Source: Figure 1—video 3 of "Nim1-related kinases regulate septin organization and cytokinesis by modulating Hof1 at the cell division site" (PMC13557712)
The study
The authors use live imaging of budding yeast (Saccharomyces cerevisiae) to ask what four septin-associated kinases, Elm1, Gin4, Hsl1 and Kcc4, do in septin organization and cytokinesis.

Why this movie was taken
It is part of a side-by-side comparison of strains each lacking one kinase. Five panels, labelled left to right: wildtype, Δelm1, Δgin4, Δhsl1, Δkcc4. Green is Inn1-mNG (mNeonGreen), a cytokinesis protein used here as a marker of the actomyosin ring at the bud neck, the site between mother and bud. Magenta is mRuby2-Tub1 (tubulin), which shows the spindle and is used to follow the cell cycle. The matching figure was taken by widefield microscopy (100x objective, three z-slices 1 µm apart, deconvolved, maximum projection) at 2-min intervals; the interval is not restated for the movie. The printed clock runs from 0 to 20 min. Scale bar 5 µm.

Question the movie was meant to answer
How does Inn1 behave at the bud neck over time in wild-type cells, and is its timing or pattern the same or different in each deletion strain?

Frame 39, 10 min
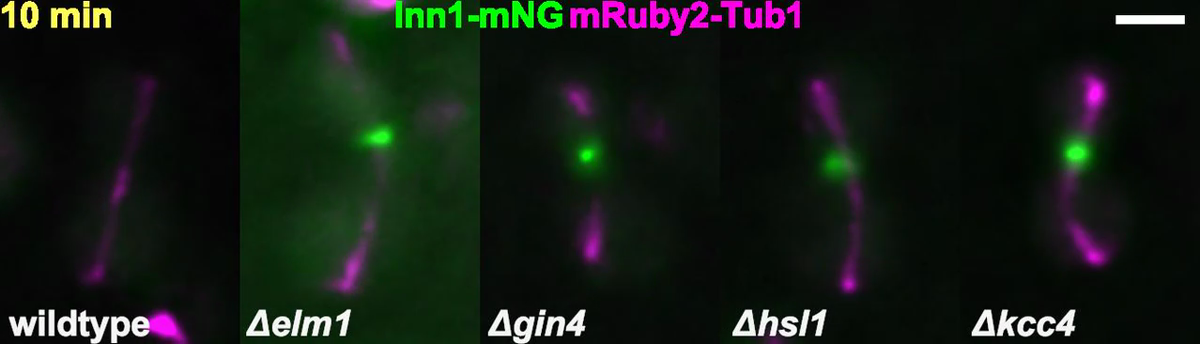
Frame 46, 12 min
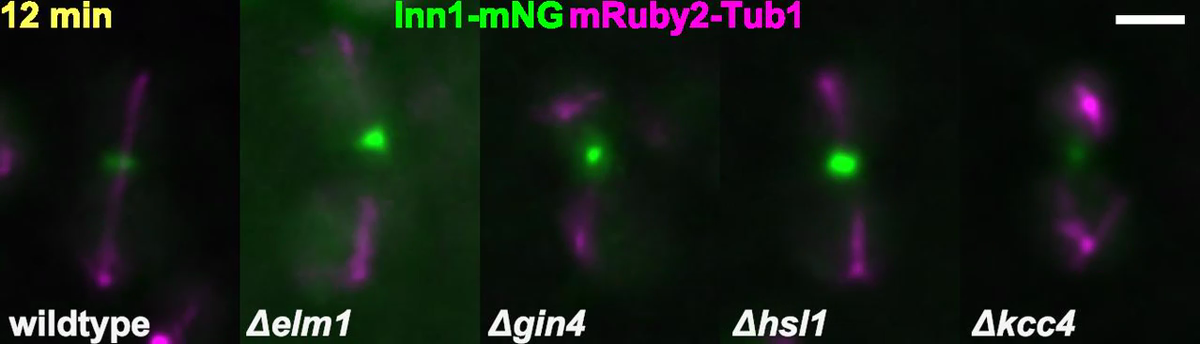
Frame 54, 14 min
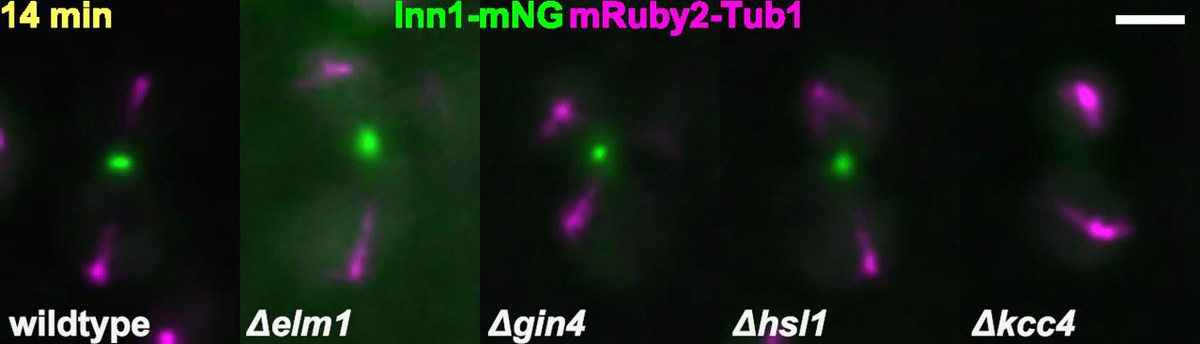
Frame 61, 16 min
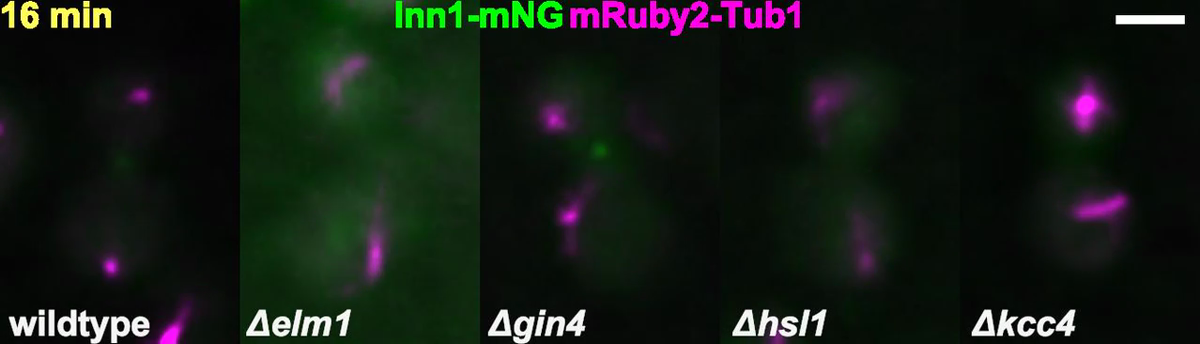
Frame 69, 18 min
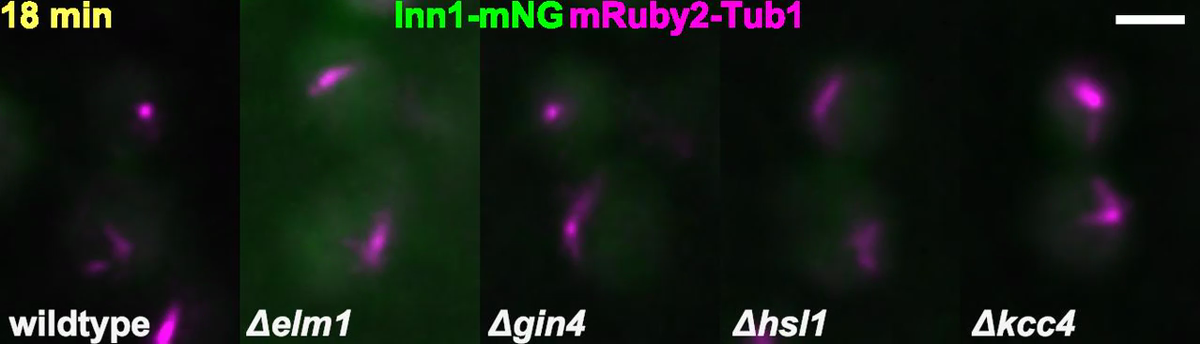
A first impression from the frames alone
Δgin4 Inn1 narrows quickly, then stalls as a persistent dot. Inn1 reaches a dot about 1 µm across within one step (8 to 10 min), stays bright through 14 min, is weaker but distinct at 16 min and gone at 18 min. Wild type goes from a bright patch at 14 min to a trace at 16 min. Even without the very faint 6-min signal, Δgin4 Inn1 lasts about 8 min. Fast early narrowing followed by slow removal points to a defect in final closure or clearance rather than slow contraction overall. The dot is close to the resolution limit, so slow closure below that size would also look like a stall.

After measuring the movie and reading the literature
Yeast division spot lingers but drifts sideways
In the single yeast cell shown without the kinase Gin4, a division protein stays at the bud neck about two frames longer than in the single wild-type cell, a delay the paper already reports, and the spot slides about 1 µm sideways in the image while it lasts, so it is not a spot at rest.

What cannot be tested comes first: there is one cell per strain, no membrane or septum marker, and three z-slices every two minutes. The cause is therefore inferred.

Inn1 couples contraction of the actomyosin ring to building the primary septum. The first reader saw Δgin4 Inn1 shrink quickly to a dot and stall, and proposed a defect in final closure or clearance. After removing repeats the movie holds eleven time points.

The persistence is there in this cell. Inn1 is clear in five frames (8-16 min), against two and a trace in the WT cell and three in the Δhsl1 and Δkcc4 cells.

The two-stage story holds less well. The patch is already small and lopsided, brightest at its left, when first bright; its width goes 1.59, 1.38, then a flat 1.16 µm. The flat width fits a stall, but the spot is not at rest: it moves 15 pixels (1.1 µm) rightward, 11.7 of them from 10 to 14 min. Repeating the cell-body registration with a synthetic control, error about 3 pixels, neither body follows that movement; the earlier 3-pixel step may be drift. The spot moves 2-5 pixels in WT, Δhsl1 and Δkcc4. It moves 11 in Δelm1, only partly explained by the cell. Against my reading, the Δgin4 spot is still from 14 to 16 min. Removal is not unusual: the last weak frame is 17% of peak in Δgin4 and in Δkcc4, a strain the paper calls normal.

The best-supported reading is slower, one-sided constriction, with the spot as the closing edge crossing the neck. Neck tilt, or a short terminal-dot phase at the end, is not excluded.

The paper already reports the essentials: Inn1 residence of about 5-6 min in wild type against 8-10 min with an abnormal pattern in gin4Δ and elm1Δ, asymmetric cells in the plotted gin4Δ cohort (n = 23), and longer Chs2 and Hof1 residence. No other movie carries Inn1. Δgin4 Hof1 also lasts, but as a broad bar. No figure could be opened.

Elsewhere, cdc55Δ cells contract Inn1 asymmetrically without longer Inn1 residence, which warns against equating asymmetry with delay. In latrunculin-treated cells a moving Chs2 signal is trailed by chitin. What remains is a suggestion from one cell: the extra Inn1 time may be spent on sideways travel. Tracking Inn1 against both neck edges in many cells, with a septum dye, would test it. Interest is low.

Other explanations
1. Terminal dot, or slow clearance from a closed septum (first reader), about 15%. For: width flat at 1.16 µm from 12 min; no motion from 14 to 16 min; widths near the smallest in the movie. Against: 11.7 px travel from 10 to 14 min; the final fade (17% of peak) matches the single Δkcc4 cell. A short closed-septum phase at 14-16 min is not excluded.

2. Rotation, bending or z-tilt of the neck moves the spot, about 15%. For: the upper body shifts left late, and only three z-slices were projected. Against: neither cell body moves right over 10-14 min. Tilt cannot be tested here.

3. Sampling phase or focus makes the extra frames, about 5%. For: 2-min steps add up to about one frame at each end, and n = 1 per strain. Against: four bright frames against one or two in WT; the paper's cohort (gin4Δ n = 23, WT n = 21) agrees.

4. Display scaling or repeated frames: unlikely. Repeats were removed; saturation hides peak height, not duration or position.

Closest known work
Nearest: PMC13557712 (source, opened): same strain and marker, longer residence and asymmetric constriction. Left over: no centroid path, and no split of the residence time into narrowing, travel and terminal dot, in the passages read.
- PMC8888506 (opened): in cdc55Δ, Myo1 contracts off-axis in 86% of cells (N = 69), and Inn1, Iqg1, Hof1, Cyk3 and Chs2 also contract asymmetrically; Inn1 residence is unchanged. Same geometry; different gene, and no longer Inn1 time, so asymmetry alone need not prolong Inn1.
- PMC7773586 (opened): under latrunculin A, Chs2-GFP constricts asymmetrically and its movement is followed by chitin (22 of 23 cells). Precedent for a travelling signal; drug, and Chs2 not Inn1.
- PMC12591035 (opened): slow asymmetric Myo1 constriction under latrunculin, worse in bni5Δ; Gin4 phosphorylates Bni5.
- Nishihama 2009 (PMC2711614, id from memory): could not be opened; its hof1Δ asymmetry is known here only as cited by the source.

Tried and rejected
- Gaussian fits capped at 255: usable on bright frames only; dim frames gave meaningless 4-µm fits.
- Haze centroids for cell motion: affected by neighbours. First masked registration gave a larger leftward upper shift than the repeat; the repeat, with a synthetic-shift control, is the one relied on.
- Explaining Δelm1 spot motion wholly by cell motion: withdrawn; the repeat leaves part unexplained.
- Slow removal: rejected; an earlier 22% for the last Δgin4 frame was relative to a lower frame. Relative to peak it is 17%, equal to Δkcc4.
- Hof1 segmentation: 0-6 min Δgin4 picked up a neighbour's spot and early WT may mix two ring edges; only persistence and broad shape are used.
- Figure images: not available.

